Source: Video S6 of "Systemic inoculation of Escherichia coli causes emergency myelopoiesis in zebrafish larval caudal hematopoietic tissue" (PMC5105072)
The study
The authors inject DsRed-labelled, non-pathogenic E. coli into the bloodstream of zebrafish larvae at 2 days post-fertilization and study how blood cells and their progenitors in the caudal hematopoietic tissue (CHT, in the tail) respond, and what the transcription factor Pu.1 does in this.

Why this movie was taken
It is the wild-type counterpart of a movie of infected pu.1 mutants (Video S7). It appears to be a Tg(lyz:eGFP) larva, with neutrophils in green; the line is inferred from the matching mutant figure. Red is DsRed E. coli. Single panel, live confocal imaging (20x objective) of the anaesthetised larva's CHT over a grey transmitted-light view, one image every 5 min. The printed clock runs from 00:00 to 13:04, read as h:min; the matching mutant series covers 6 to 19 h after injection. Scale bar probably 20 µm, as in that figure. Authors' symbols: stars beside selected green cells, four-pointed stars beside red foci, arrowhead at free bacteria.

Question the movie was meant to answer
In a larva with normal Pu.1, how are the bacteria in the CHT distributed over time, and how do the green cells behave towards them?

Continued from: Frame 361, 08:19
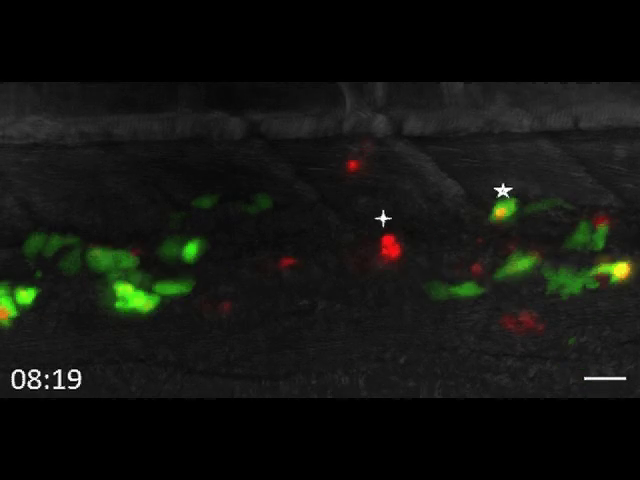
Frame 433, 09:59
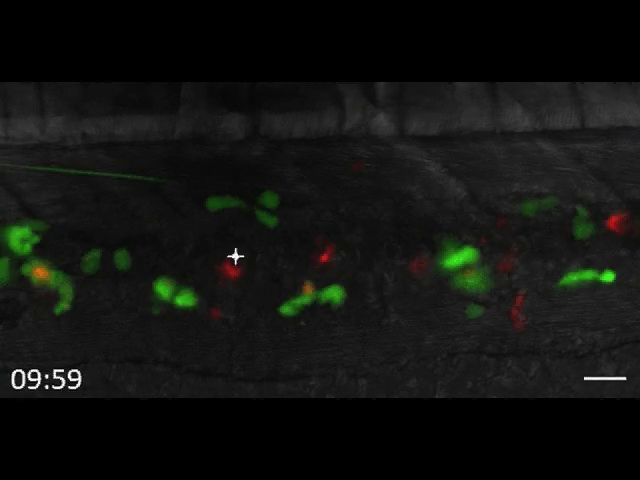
The bacterial carriers keep meeting and parting rather than fusing. Two marked foci stand about 16 µm apart at 08:24, form one mass at 08:34, lie about 14 µm apart at 08:49, and after further approaches are roughly 45 µm apart at 09:59, if the same objects are followed. Each probably rides in its own motile macrophage, though one carrier dividing is possible. A neutrophil touches one focus around 09:09, yet both stay eGFP-negative.

Detectable DsRed now drops: summed over the field, it roughly halves between the half hours before and after 09:30. Digestion, departure, depth or fading of DsRed could contribute, and both foci look dimmer at the end. Clearly loaded neutrophils also become fewer by 09:39. One starred neutrophil crawls ventrally until 09:09 and is then lost, perhaps into the vein. The other holds bright DsRed until 09:34, little at 09:39, and is unmarked by 09:49; it may have left, or digested or released its load. By 09:54–09:59 a loaded neutrophil appears farther along the tissue.

Smooth oval neutrophils line the ventral vessel at 09:14 and 09:24 and are few by 09:39, again suggesting rapid turnover, while the crowded neutrophils of 09:09 disperse.

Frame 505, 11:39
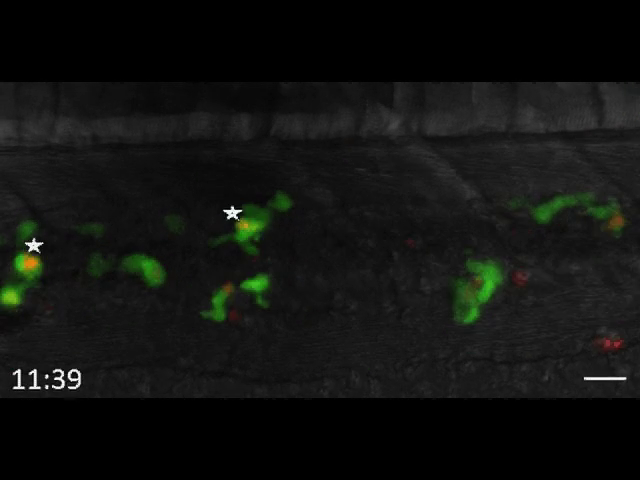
The CHT fills and empties with neutrophils in bursts, while its detectable bacteria dwindle. About a dozen neutrophils or fewer are present at 10:49–10:59; about two dozen, mostly smooth, bright and unloaded, fill the tissue at 11:04, but few of them remain at 11:09. Many are present again at 11:14–11:34, several round and ventral, and most are gone by 11:39. Changes this fast suggest transit in the circulation, perhaps after mobilization elsewhere, rather than local proliferation; the thread of eGFP drawn out beneath the notochord at 11:19 may be a neutrophil carried in the artery.

The starred loaded neutrophil keeps bright DsRed for over an hour while it crawls, stretches and rounds up. The dorsal neutrophils stay nearly still and unloaded until 11:29; at 11:34 and 11:39 one there contains DsRed. A free focus about 35 µm away until 11:29 is missing at 11:34, but uptake and arrival of a loaded cell are both possible.

eGFP-negative foci are fewer and dimmer, and summed DsRed is about a fifth of that in the first hour, through digestion, departure, depth or fading. One probably crawls out of view by 10:44. The ventral starred one creeps about 40 µm after 10:29, surviving neutrophil contact at 11:04.

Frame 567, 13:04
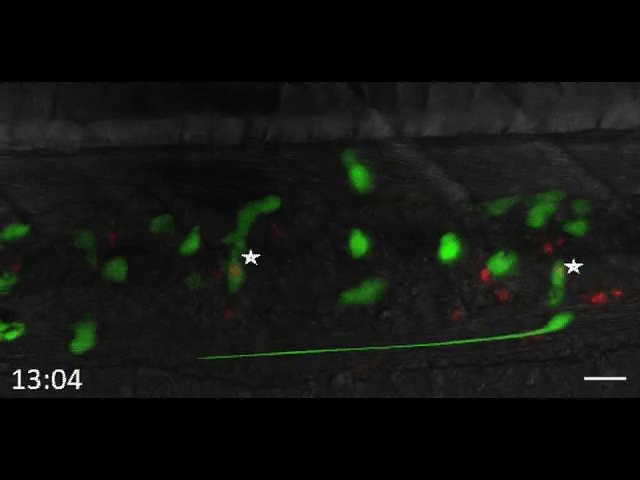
The neutrophils pass through the CHT in further bursts, while most detectable DsRed is gone. Around twenty, mostly bright, smooth and unloaded, are present at 12:14 and again at 12:49, with fewer between and after, and oval ones lie along the vein. At 13:04 one ventral cell trails a straight eGFP thread of roughly 160 µm; it may be a neutrophil swept along the vein during the scan, or a tether drawn out by flow.

At 12:34 neutrophils curl around DsRed at their margin; by 12:44 they have moved off and eGFP-negative bodies stand nearby. The dorsal site still holds DsRed at 11:44 but not from 11:49, while a starred neutrophil just ventral carries DsRed from 11:59 to the end, so the load probably belonged to a visiting or overlapping neighbour.

Summed DsRed is lowest around 12:00–12:30 and stays near a tenth of its first-hour value, though a few eGFP-negative foci are bright again by 12:59–13:04, perhaps by arrival or a change in depth. The overall fall fits digestion, but departure, depth and DsRed fading are not excluded. Thus, with normal Pu.1, the remaining bacteria stay in small foci, probably inside macrophages, some neutrophils carry bacteria and many patrol and leave. Complete clearance is not seen.

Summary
In the caudal hematopoietic tissue, phagocytes hold most of the visible E. coli while neutrophils patrol. At 00:00, probably about 6 h after injection, clearance from the blood is already advanced: DsRed sits in compact foci, with only faint specks marked as free bacteria. Some lyz:eGFP neutrophils carry DsRed and keep it through hours of crawling and shape change, probably in phagosomes. Most other foci lack eGFP. Several move, meet and part, as at 02:24–02:34, 04:39–04:54 and 07:54–09:59, so they probably ride in macrophages; nearly static ones may sit in sessile macrophages or endothelium. Neutrophils repeatedly press against these carriers, sometimes in swarms lasting minutes (03:54–04:04, 05:34–05:59, 06:54–07:09), yet the carriers usually reappear intact. Free specks are marked again at 05:04–05:29 and 07:09, their capture unseen. Bright, unloaded neutrophils appear in bursts (11:04, 11:14–11:34, 12:14, 12:49), and numbers turn over quickly, especially ventrally. Detectable DsRed declines slowly until about 09:00, then steeply, to roughly a tenth of its first-hour value in the last hour, although some foci persist at 13:04.

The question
Largely descriptive. With normal Pu.1, the bacteria stay mainly in discrete foci throughout, some inside neutrophil outlines and many in eGFP-negative sites, with few visible free bacteria (00:00, 02:34, 04:39, 06:29, 13:04), and most of their signal disappears over 13 h. Neutrophils behave dynamically: some retain bacteria while crawling, others inspect carriers, gather briefly and leave. The movie does not clearly show a neutrophil taking up a free bacterium or emptying a carrier; candidates at 02:54, 05:14, 07:24 and 11:34 remain ambiguous or later look like hidden foci or visiting loaded cells. Without a macrophage label or depth information, the carriers' identity and the cause of the DsRed decline stay unresolved. In the matching mutant movie, scattered specks and rods are marked as free bacteria in images sampled from start to end, so compact, cell-like foci are what distinguishes this larva; this is one larva of each kind. DsRed falls there too, to about a quarter, so the decline alone does not measure Pu.1-dependent killing.

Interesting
First, neutrophils touch infected carriers repeatedly without lasting transfer of DsRed (02:04–02:19, 06:54–07:09). They may sense signals from infected phagocytes but be unable to reach enclosed bacteria. I am fairly confident of the contacts, less of the cause. Adding an mpeg1 macrophage reporter, with faster z-stacks, would test it.

Second, brief neutrophil bursts come and go between successive 5-min images, including about two dozen cells at 11:04 and few at 11:09. They could reflect mobilization from elsewhere and vascular transit; eGFP threads near the artery (11:19) and vein (13:04) fit cells moving in flow. The numbers change clearly, but route and infection dependence are uncertain. Photoconverting neutrophils outside the tissue, labelling vessels and imaging mock-injected larvae would show both.

Third, DsRed falls steeply after about 09:00 while the eGFP signal changes much less, yet a few eGFP-negative foci persist or brighten at the end. Digestion could explain the fall, but departure, depth, bleaching or loss of DsRed by dying or plasmid-free bacteria could contribute, so confidence in the cause is low. A pH-sensitive reporter, viable bacterial counts and macrophage depletion would separate these and show whether other cells hold the bacteria.

